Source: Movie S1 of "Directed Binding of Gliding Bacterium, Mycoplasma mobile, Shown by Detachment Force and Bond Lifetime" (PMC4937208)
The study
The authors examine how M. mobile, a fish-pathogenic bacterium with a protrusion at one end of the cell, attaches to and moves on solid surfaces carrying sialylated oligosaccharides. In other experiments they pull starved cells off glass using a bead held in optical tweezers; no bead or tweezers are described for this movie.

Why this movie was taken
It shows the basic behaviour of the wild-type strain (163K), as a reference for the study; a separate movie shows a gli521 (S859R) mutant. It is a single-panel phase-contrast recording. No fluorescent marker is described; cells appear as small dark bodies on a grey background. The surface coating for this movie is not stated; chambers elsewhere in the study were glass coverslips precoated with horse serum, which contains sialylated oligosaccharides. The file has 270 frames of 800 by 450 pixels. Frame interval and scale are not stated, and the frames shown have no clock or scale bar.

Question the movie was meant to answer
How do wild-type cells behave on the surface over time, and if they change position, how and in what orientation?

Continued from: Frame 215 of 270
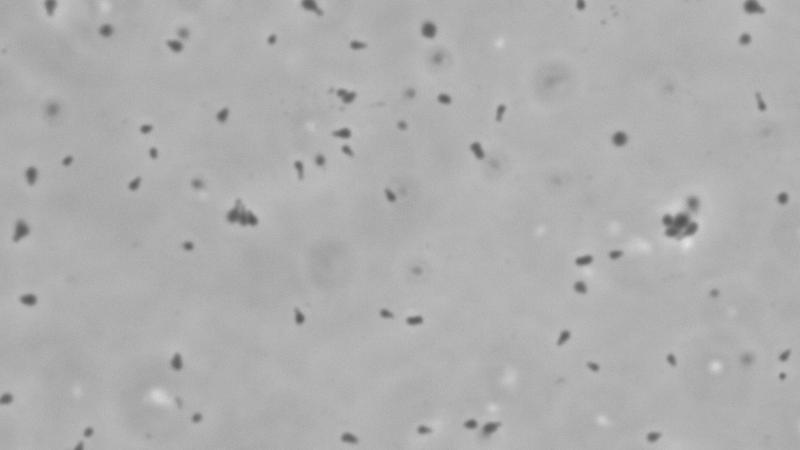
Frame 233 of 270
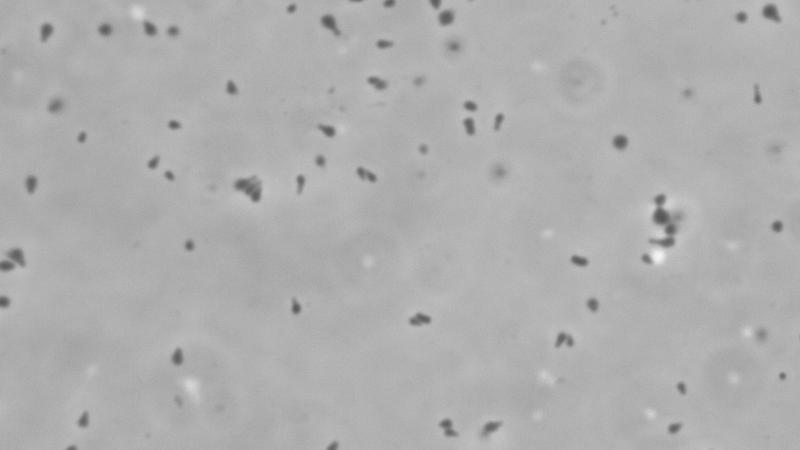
The cells' independent pulls now open the rosette at the right into a bent column, and the original three-cell chain comes through it together. Its small front cell swings up over the large middle cell without letting go, and its rear cell sharpens, then blurs again while staying alongside. The two newcomers shift to the lower side: the cell that had trailed the chain lies between the middle cell and the long flask, whose slender protrusion now points leftward. So the chain's contacts outlast ordinary collisions and bend freely. Meanwhile the small cell that left the blunt rod glides up to the column's lower end.

Near the left edge, the large flask swings its protrusion from lower-left to lower-right before an incoming cell touches it, again showing that turning need not follow collision.

Elsewhere opposed gliders meet: the central small flask, still climbing, reaches a small tapered cell tip to tip, and two cells at the bottom come together and overlap side by side. At upper left, by contrast, two cells pass closely and continue on their own headings. Below centre, another small tapered cell runs into a blunt rod and slides alongside it. The crowd left of centre keeps climbing and turning as one, so its members' pulls still give a net force.

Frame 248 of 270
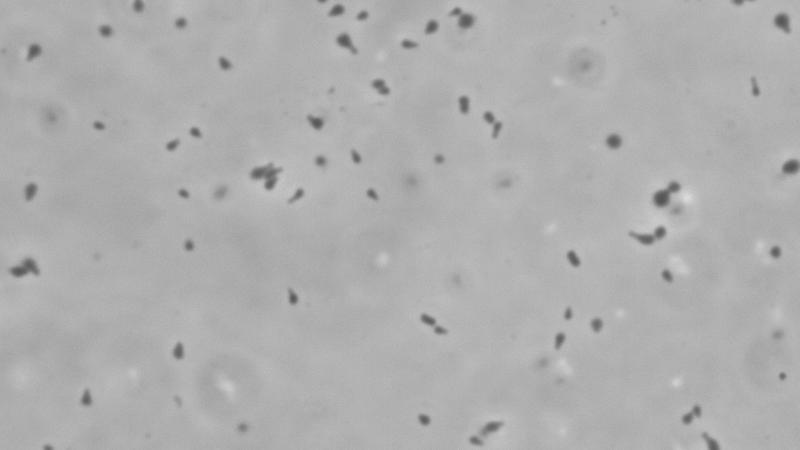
The cells' opposed pulls now break the bent column at the right in two, and the split falls between the chain and its newcomers. The chain's large middle cell climbs with its small front cell on top, and its blurred rear cell remains beside them. The long flask edges leftward tip-first with the other newcomer at its rear, and a gap opens between the two groups. That partner may be towed or may add its own pull. The small cell that had come up from the blunt rod moves off, so its contact was brief.

Opposed pairs also resolve by passing. The central small flask and the cell it met tip to tip slide by and part in opposite directions. Above them, an oval cell rounds a climbing blunt rod and runs into a neighbouring flask. The overlapped bottom pair separates too, one of them reaching a nearly stationary flask. Below centre, the small tapered cell slides along the blunt rod and emerges at its far end, tip leading.

By contrast, the large flask at the left edge and its incoming neighbour travel rightward together, and the crowd left of centre keeps moving as a group, so some contacts still allow a net pull.

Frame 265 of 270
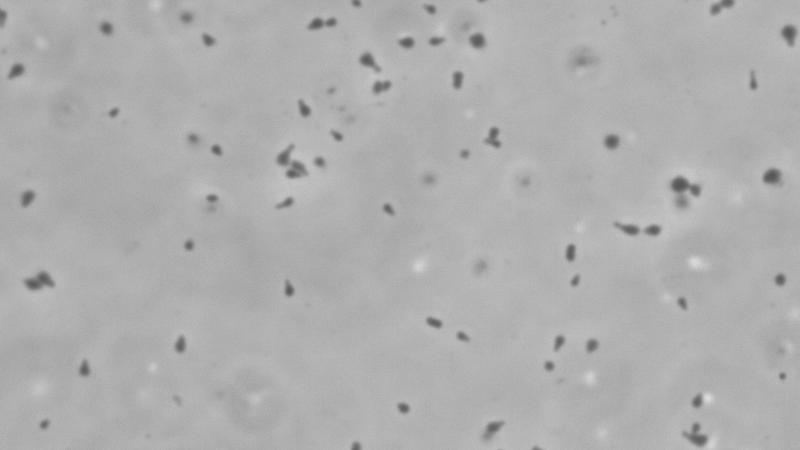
Each cell's own propulsion continues to sort the contacts. At the right, the long flask and its partner straighten into a line heading left, and a small gap opens between them. Once they are in line, the flask advances at only about half a typical glider's pace and the partner at less than half of the flask's, so the partner is probably a drag, perhaps towed by a stretching link too thin to see. The chain's large middle cell rises while its small front cell swings to the leading side, still joined. The rear cell sharpens, then softens again beneath them, as expected of a body tethered at a changing tilt. The small cell that had touched the column departs taper-first.

Elsewhere, two small opposed cells near the top overlap and pass, and below centre the small tapered cell leaves its blunt rod behind, tip leading. Another small cell climbs almost to a different blunt rod. The crowd left of centre opens as it moves, with one taper pointing ahead.

Surface exchange continues too: a blurred body below centre-right sharpens into a small round cell, probably settling without clear gliding yet, while a tapered cell left of the crowd rounds and blurs, probably losing its hold.

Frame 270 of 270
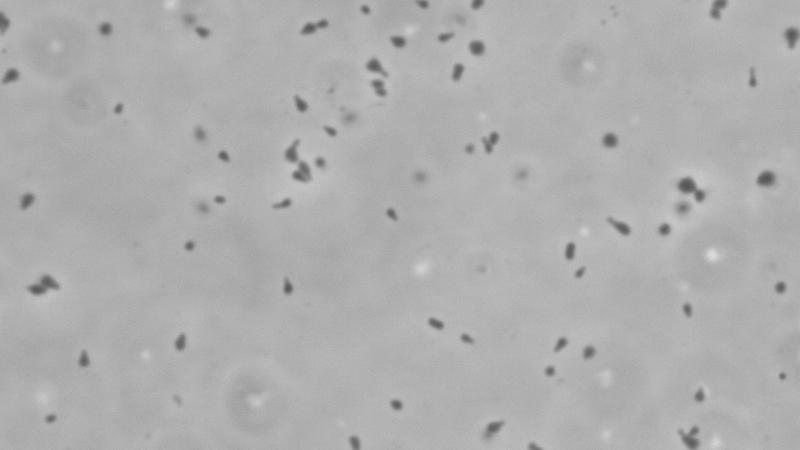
The gliding cells keep working independently to the end, and one partnership now fails. At the right, the long flask roughly doubles its pace tip-first as the gap behind it widens, while its partner loses its tapered outline, rounds up and slips back in the floaters' direction. The partner was therefore probably a towed load with little grip, and is now perhaps tilting on a weak hold.

Other contacts resolve by self-propulsion: the two small cells that passed near the top move further apart on opposite headings, and left of centre a small glider pulls clear of a blurred body moving the other way. The crowd there tightens again as it shifts. The original chain is still together: its large middle cell keeps the small front cell, and the blurred rear cell trails slightly below.

Over the movie, wild-type cells mostly travel protrusion-first, turn without needing collision, and repeatedly form and break contacts. That fits many legs pulling along each cell's axis with reversible grip, though the legs themselves were never resolved.

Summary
In other work, *M. mobile* glides with Gli349 legs that bind sialylated oligosaccharides and release them, with Gli521 transmitting force and ATP as fuel (PMC6935860, PMC6068192). This movie shows the resulting behaviour, not the proteins. Flask-shaped cells pointing in many directions (frame 1) were gliding independently, mostly protrusion-first, by frame 28, and still did so at frame 270. Cells turned without touching others (frames 104 and 233). Opposed cells met, slipped past and separated (frames 74–94, 233–248), as expected if each keeps pulling along its own axis with little cell-cell adhesion. One contact lasted: a three-cell chain travelled and bent together (frames 28–183), passed through a rosette with two newcomers (frames 197–233) and came out still together, while the newcomers left (frame 248) and then parted (frame 270). Attachment was also reversible, because cells blurred and drifted off or sharpened from floating bodies (frames 64–74, 114). A minority stayed nearly fixed. Many legs working out of step probably explain the steady travel, but this is inference.

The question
Wild-type cells stay mostly on the surface and glide along their long axis with the protrusion leading. In tracked stretches where the taper was clear, about 95% moved within 45° of the protrusion's direction. Frame 28 shows this best, with neighbours moving taper-first on different headings, and frames 84–94 show two flasks passing and separating. Floating bodies drift steadily one way while gliders take all headings, which excludes flow as the common cause. The movie answers clearly that cells move, and in what orientation. It answers "how" only partly: the motion fits surface-gripping propulsion, but it shows no legs, energy source or sialic acid dependence. Without interval or scale, speed is unknown, and small round cells often hide their polarity. The separate gli521 mutant recording also shows gliding, with about half the displacement per frame, but this is not a speed comparison until both scales and intervals are known.

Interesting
1. Cells steer without collision, and more turn clockwise than counterclockwise as filmed: of tracks that turned over 30°, 63 went clockwise and 34 counterclockwise. The long flask made a full clockwise turn (frames 28–222) and the chain about one and a half, led by its small front cell; a large flask turned the other way (frame 233). Strokes slightly tilted from the cell axis, known from other work (PMC6935860), could cause such a bias. I am confident of the turning, less so of the bias, because broken tracks count some cells twice. Tracking curvature while imaging tagged Gli521 could test it.

2. Some attached cells barely travel. One round cell near the upper left stays within about half a body length from frame 1 to 270, and one member of the central cluster is left fixed when its neighbours glide away after about frame 70. Cells may be bound without net propulsion, through inactive, opposed or misplaced legs, or may be dying. The immobility is clear, the cause unknown. Viability and ATP reporters, plus free sialyllactose to test release, would help separate these.

3. Gliders often shed blurred partners (frames 135 and 183), whereas the chain's front and middle cells stayed joined from first to last, and its rear cell stayed beside them even when blurred. The chain ran at about nine-tenths of a typical single glider's pace. Its joints may be incomplete divisions or stronger adhesion. I am confident the chain was more durable, unsure why. Membrane dye with photobleaching could test for continuity, and time-lapse from single cells for shared ancestry.

